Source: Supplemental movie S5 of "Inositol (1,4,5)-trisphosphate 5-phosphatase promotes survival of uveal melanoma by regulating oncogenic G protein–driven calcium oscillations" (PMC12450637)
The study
The authors examine INPP5A, an enzyme that degrades the calcium-releasing messenger IP3, in uveal melanoma cells. They compare lines driven by constitutively active GNAQ or GNA11 with a line driven by mutant BRAF.

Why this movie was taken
It films the BRAF-driven line, OCM-1A (BRAF-V600E), for comparison with the GNAQ/11-driven lines MP41 and MP46; no drug is listed. Cells on fibronectin-coated glass were loaded with Oregon Green 488-BAPTA-1, AM, a dye that brightens when it binds calcium; brightness (greyscale) therefore reports cytoplasmic calcium, though baseline brightness can also vary with dye loading and cell shape. Single panel, widefield fluorescence, 10X objective, room temperature; images were collected every 10 s. Total duration and scale are not given, no clock is printed, and some file frames are repeats.

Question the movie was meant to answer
Does cytoplasmic calcium in individual cells of this line change over time without added stimulus, and if so, how and in which cells?

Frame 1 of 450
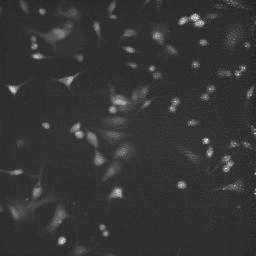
These are uveal melanoma cells, sparsely attached to fibronectin and filmed without added stimulus to see whether their cytoplasmic calcium stays steady or fluctuates. Cells normally hold this calcium near 100 nM by pumping it into the ER and out across the plasma membrane. When Gq activates phospholipase C-β, IP3 opens ER channels and calcium escapes; INPP5A ends the signal by degrading IP3. Mutant GNAQ or GNA11 drives that pathway constantly, whereas BRAF-V600E feeds the MAPK cascade downstream of it. If this is the OCM-1A line, as captioned, there is no known oncogenic drive on IP3, so a mostly quiet population would be the simple expectation, though serum factors, ATP released by cells or calcium entry could still trigger transients.

At this moment the population is mixed in shape: some cells are spindle-like or stellate with thin processes, a few are broadly spread and dim, and many are small and round, singly or in pairs, probably loosely attached, recently divided or unhealthy. The round cells and compact cell bodies are often brightest, but they are also thicker, so more dye lies in the light path. One frame therefore cannot rank resting calcium between cells; only a change within the same cell will reveal signalling.

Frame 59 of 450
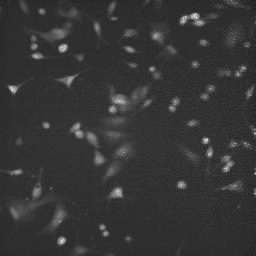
The attached cells hold their cytoplasmic calcium roughly steady over this interval: the spindle, stellate and spread cells each keep close to their starting brightness, with no sustained rise and no wave passing to neighbours. That fits balanced leak and pumping without strong IP3-driven release, though brief spikes between the moments compared could be missed.

The one conspicuous newcomer, a bright round cell below the large branched cell at upper left, is probably not a calcium response. A broad, faint haze lay there at the start; it vanished as the sharp round cell appeared early on, and the cell then stayed bright. A suspended cell sinking into the focal plane explains this better than a resident cell switching on. A smaller, dimmer body low in the field, which sharpened from a faint blur, probably settled the same way.

Meanwhile, some cells slightly shift or reshape their edges and processes, so motility continues without an obvious calcium change.

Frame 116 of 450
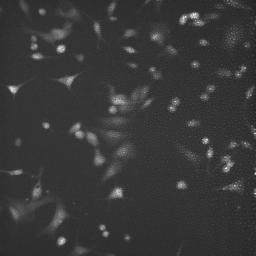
Most cells keep their cytoplasmic calcium level, but one or two small, local rises probably occur. An isolated round cell between the central cluster and the right edge brightens by roughly 10% from about frame 84, stays up for over two minutes and returns to baseline without changing size or place. A small spindle cell beside the touching pair near the top centre brightens by about a fifth in a single image at frame 66; one image could also be noise. Neither cell's neighbours follow, so nothing spreads. A rise confined to one cell, with its outline unchanged, fits brief release from the ER or calcium entry that pumps then clear, though a small change in focus or thickness is not excluded. For the rest of the population, leak and removal look balanced. That does not show that IP3 is absent, only that any present seldom raises calcium visibly.

The round cell that appeared near the large branched cell creeps sideways by a fraction of its diameter and looks rounder, yet stays about as bright; the small body low in the field also shifts slightly. This supports the earlier reading that both settled from suspension and are probably still weakly attached. The stellate cells adjust their fine processes without an accompanying calcium change.

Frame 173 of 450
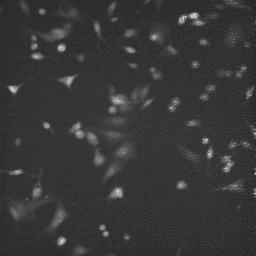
Most cells show no calcium response, but a slow loss of dye signal is beginning: the median cell is about 6% dimmer by the end. Dye loss or bleaching is the likely cause, since it affects many cells gradually. Against this, two cells brighten briefly without changing outline. The round second cell of the chain left of the central cluster rises by 5–9% around frames 159–168, and the bright round cell near the bottom of the field rises by about 10% for under a minute at frames 168–171. Neighbours do not follow. These are probably small, local calcium rises that pumps clear, though changes this small are near the limit of certainty. The upper cell of a small touching pair near the top centre does the opposite, losing about a fifth of its signal as it reshapes against its neighbour; flattening, dye loss or falling calcium could each contribute.

The clearest structural activity is in a small, isolated round cell left of the central cluster, which had at most a faint stub and now bears a thin process that becomes distinct about midway and persists. This cell is probably extending a protrusion, driven by actin, to probe or grip the fibronectin, though a trailing fibre left by slight movement is possible. Its body keeps its brightness, so no sustained whole-cell calcium rise accompanies the change; a local or brief signal could escape detection here. The settled round cell near the large branched cell keeps drifting slightly, consistent with weak attachment.

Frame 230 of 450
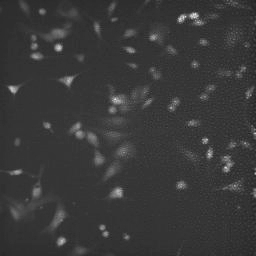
The cells show no population-wide calcium response and no rise spreads between neighbours, but they do not hold their dye signal level: most dim together and the median cell loses about 13%. So gradual and widespread a fall fits dye leaving the cells or bleaching better than a calcium signal, although a slow calcium fall cannot be separated from it. Leak and removal show no abrupt imbalance in most cells.

The main local change is in the central cluster. Its brightest cell body develops a more compact bright spot on its left side by about a third of the way through, while the rest of the body dims slightly; the pattern then persists. A cell that gathers its cytoplasm or shifts over a neighbour would concentrate dye this way, and the lasting, uneven pattern fits that better than a calcium spike, though a small sustained local rise is not excluded.

The small round cell that grew a process now has a broader body and a shorter, fainter process. Its body dims by about a fifth, somewhat more than most cells. It is probably flattening onto the fibronectin, which thins the dye path, so the extra dimming need not mean falling calcium. The settled round cell keeps drifting at near-constant peak brightness.

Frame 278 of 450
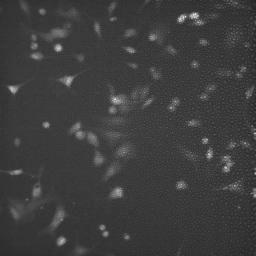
One attached cell probably raises its cytoplasmic calcium. The large curved cell just above the bright round cell near the bottom of the field brightens by roughly 10% along its whole body at about frame 251, stays raised for about a minute and a half, then returns. Its size and place do not change, and the rest of the population does not follow. A whole-cell rise with an unchanged outline fits brief calcium release or entry cleared by pumps, though a small focus change is not excluded. Most other cells keep fading slowly, by about 9%, while the cell-free background lightens; nothing passes through the clusters.

The clear structural event is in the small isolated round cell left of the central cluster. It pulls in its process, which shortens to a stub early on and is gone by about midway, and the body then stays compact and round, so its flattening did not last. The cell has probably lost an adhesion and let actomyosin tension round it up. Its body brightens slightly while other cells fade. Rounding thickens the dye path, so this need not mean rising calcium; a modest rise accompanying the retraction cannot be excluded. Its neighbours show no matching change, which points to a local adhesion event rather than a shared signal.

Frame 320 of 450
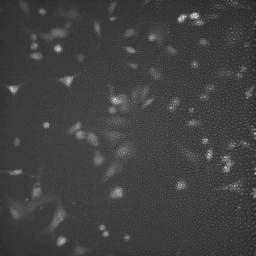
Attached cells show no convincing calcium response within this interval: none clearly flares and no rise passes between neighbours. Their dye signal continues its slow loss, by about 5% in the median cell, against a lightening background, so no strong, sustained calcium release is visible.

The one new feature is a small, dim, round body in the gap between a touching pair right of the central cluster and the elongated cell below it. A broad, faint disc first drifts in across the touching pair at about frame 290. It then moves into the gap and shrinks to the sharp body by about two-thirds of the way through, taking roughly two minutes. This is what a suspended cell or cell fragment looks like as it sinks into focus, as with the earlier arrivals, so it is not a resident cell switching on its calcium. The pair's brief apparent brightening comes from the disc passing over it, not from a response of its own.

The small cell that retracted its process stays compact and grows no new one, so the rounding has lasted. Its brightness holds steady, giving no sign of a sustained calcium rise in the rounded state.

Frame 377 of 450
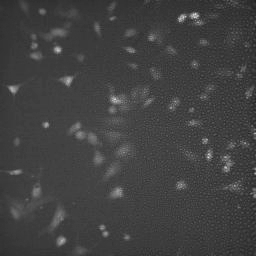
Two round cells probably raise their calcium briefly and separately. A lone round cell below and to the right of the central cluster brightens by roughly 10% until about frame 331, and the round second cell of the chain left of the cluster rises by about the same amount at frames 350–356. Each returns within about a minute or two with its outline unchanged, and neighbours do not follow. Small focus changes are not excluded, but the chain cell has now risen a second time, which suggests it can repeat such events. The rest of the population continues its slow fade, by about 9%, with no flare or wave, so frequent or prolonged release through IP3 receptors is increasingly unlikely.

Shape keeps changing slowly. In the same chain, the cell just above the lowest one loses its tapered end, and near the end of the interval a faint spot sits just beyond it. The cell has probably pulled back a protrusion and left its tip or a thin strand attached. Near the right edge, the upper cell of a small pair becomes elongated and puts out a fine process, probably as it spreads.

The small cell that rounded up remains compact, and the dim body right of the central cluster persists without flickering, as a settled cell would. The round cell near the large branched cell still drifts, so it is probably still weakly attached.

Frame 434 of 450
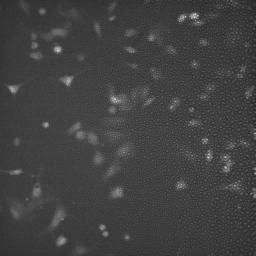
One cell shows the longest small brightening so far. The upper cell of the isolated round pair low in the field brightens by about a fifth at frame 411 and remains raised at the end of the interval, some two and a half minutes later. Its outline stays the same and its touching partner does not brighten with it. This is probably a calcium rise confined to one cell, with release or entry outrunning removal for a while; a small lift toward focus is the main alternative. It does not spread, which argues against strong coupling even between touching cells. Elsewhere the slow fade goes on, by about 9%, without clear flares in most cells. Because no stimulus is given, the movie does not show how strongly these cells could respond, so the general quiet cannot be assigned specifically to low IP3 or to BRAF-V600E.

The structural changes are small. In the chain left of centre, the blunted cell keeps its shape and the faint spot beyond it stays in place, so the protrusion has not regrown. The settled round cell near the large branched cell barely moves now, perhaps because its attachment has firmed, while the small rounded cell stays compact.

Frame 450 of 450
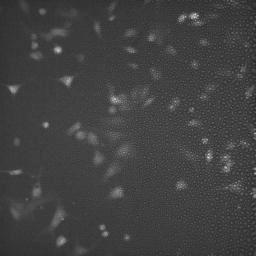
One cell probably raises its calcium as the recording ends. The elongated cell just below a small round cell, beside the tight group of bright cells near the right edge, brightens by about a fifth from frame 440, holds this for about a minute and starts to fall in the last images. Its size and place do not change, and the group beside it does not follow. The upper cell of the isolated round pair meanwhile returns to its earlier level, so its rise was a passing one. Other cells stay level over this short stretch, the settled round cell hardly moves, and the small rounded cell remains compact.

Across the movie, then, most unstimulated cells show no clear calcium transient, but a few show small, brief, isolated brightenings of roughly 10–20% lasting up to a few minutes, with no wave. They probably report calcium release or entry that pumps clear, and little sustained IP3-driven release is visible. Most cells also lost signal slowly, which dye loss or bleaching would explain, and dye brightness alone does not give the absolute calcium level. If this is OCM-1A, the near-quiet fits a line lacking mutant GNAQ/11, but the uncertain file identity and the lack of a stimulus here prevent a firm link to genotype.

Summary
In these uveal melanoma cells, captioned OCM-1A, cytoplasmic calcium depends on leak and release balanced against pumping into the ER and out of the cell. IP3 from phospholipase C-β would favour release; INPP5A would limit it. No stimulus was given. The file holds about 300 different images, or about 50 minutes at 10 s each.

Most cells showed no clear transient, but a few brightened alone by roughly 10–20% for between half a minute and a few minutes, without changing outline. Examples are the large curved cell at frames 251–264, the upper cell of the isolated round pair from frame 411, and an elongated cell near the right edge from frame 440. None passed its rise to a neighbour.

Three bodies sank into focus: a bright round cell beside the large branched cell, a dimmer one low in the field, and another right of the central cluster by frame 305. An isolated cell extended a process by frame 173 and had withdrawn it by about frame 255. Most cells stayed near their starting brightness for the first third or so, then faded; the median cell lost about 40% overall while the background lightened. Dye loss or bleaching probably explains this, though a slow calcium fall is not excluded.

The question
Yes, but rarely and weakly. Of about 70 cells followed in every image, fewer than one in six showed a plausible brief rise, each on its own and mostly once; the second cell of the chain left of the central cluster rose twice, near frames 162 and 353. There was no regular oscillation, synchronized rise or wave. These rises are probably calcium, because the outline and position stay fixed and other cells do not follow, but a single-wavelength dye cannot rule out small focus or thickness changes. The settled bodies and the reshaping cell in the central cluster are not responders.

The contrast with a GNAQ-mutant line is large: in the MP46 recording (S3), the same kind of measurement found transients in 83 of 120 cells over about 30 minutes, typically about 36% high. So the dye can report such events and frequent ones would have been seen here. A second file captioned OCM-1A (about 15 minutes, 75 cells) showed almost no transients, but its cells look different, with long linking processes and few round cells. One of the two files may therefore be mislabelled, possibly MP41, and this movie's near-quiet cannot safely be attributed to BRAF-V600E or to low IP3. Events shorter than 10 s, or within part of a cell, would be missed.

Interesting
1. *Rare isolated rises.* A few cells brighten alone, and touching neighbours stay unchanged. Spontaneous IP3-receptor release, local ATP signalling or calcium entry could cause this. Moderately sure that the rises are real, less sure that they are calcium. Test with ratiometric imaging, calcium-free medium and a Gq or IP3-receptor blocker, in authenticated cells.

2. *Process withdrawal and compaction.* The stellate cell left of the central cluster and the cell with a long process below the large branched cell have shorter or fainter processes by frames 377–450, and the cluster's brightest cell concentrates its signal on one side by about frame 200. Adhesion may be weakening through cooling, light damage or calcium buffering by the dye. Moderately sure, since fading hides thin processes. Test with a membrane marker and a volume dye at 37 °C, with less light and without the calcium dye.

3. *Uneven fading.* Cells keep anywhere from under half to over four-fifths of their signal, with no clear relation to how large or spread they are. Differences in dye export, membrane integrity or calcium could produce this. The MP46 and second OCM-1A recordings fade too, so it is not special to this culture. Test with raw intensities, a calcium-insensitive dye and transporter inhibition with probenecid.

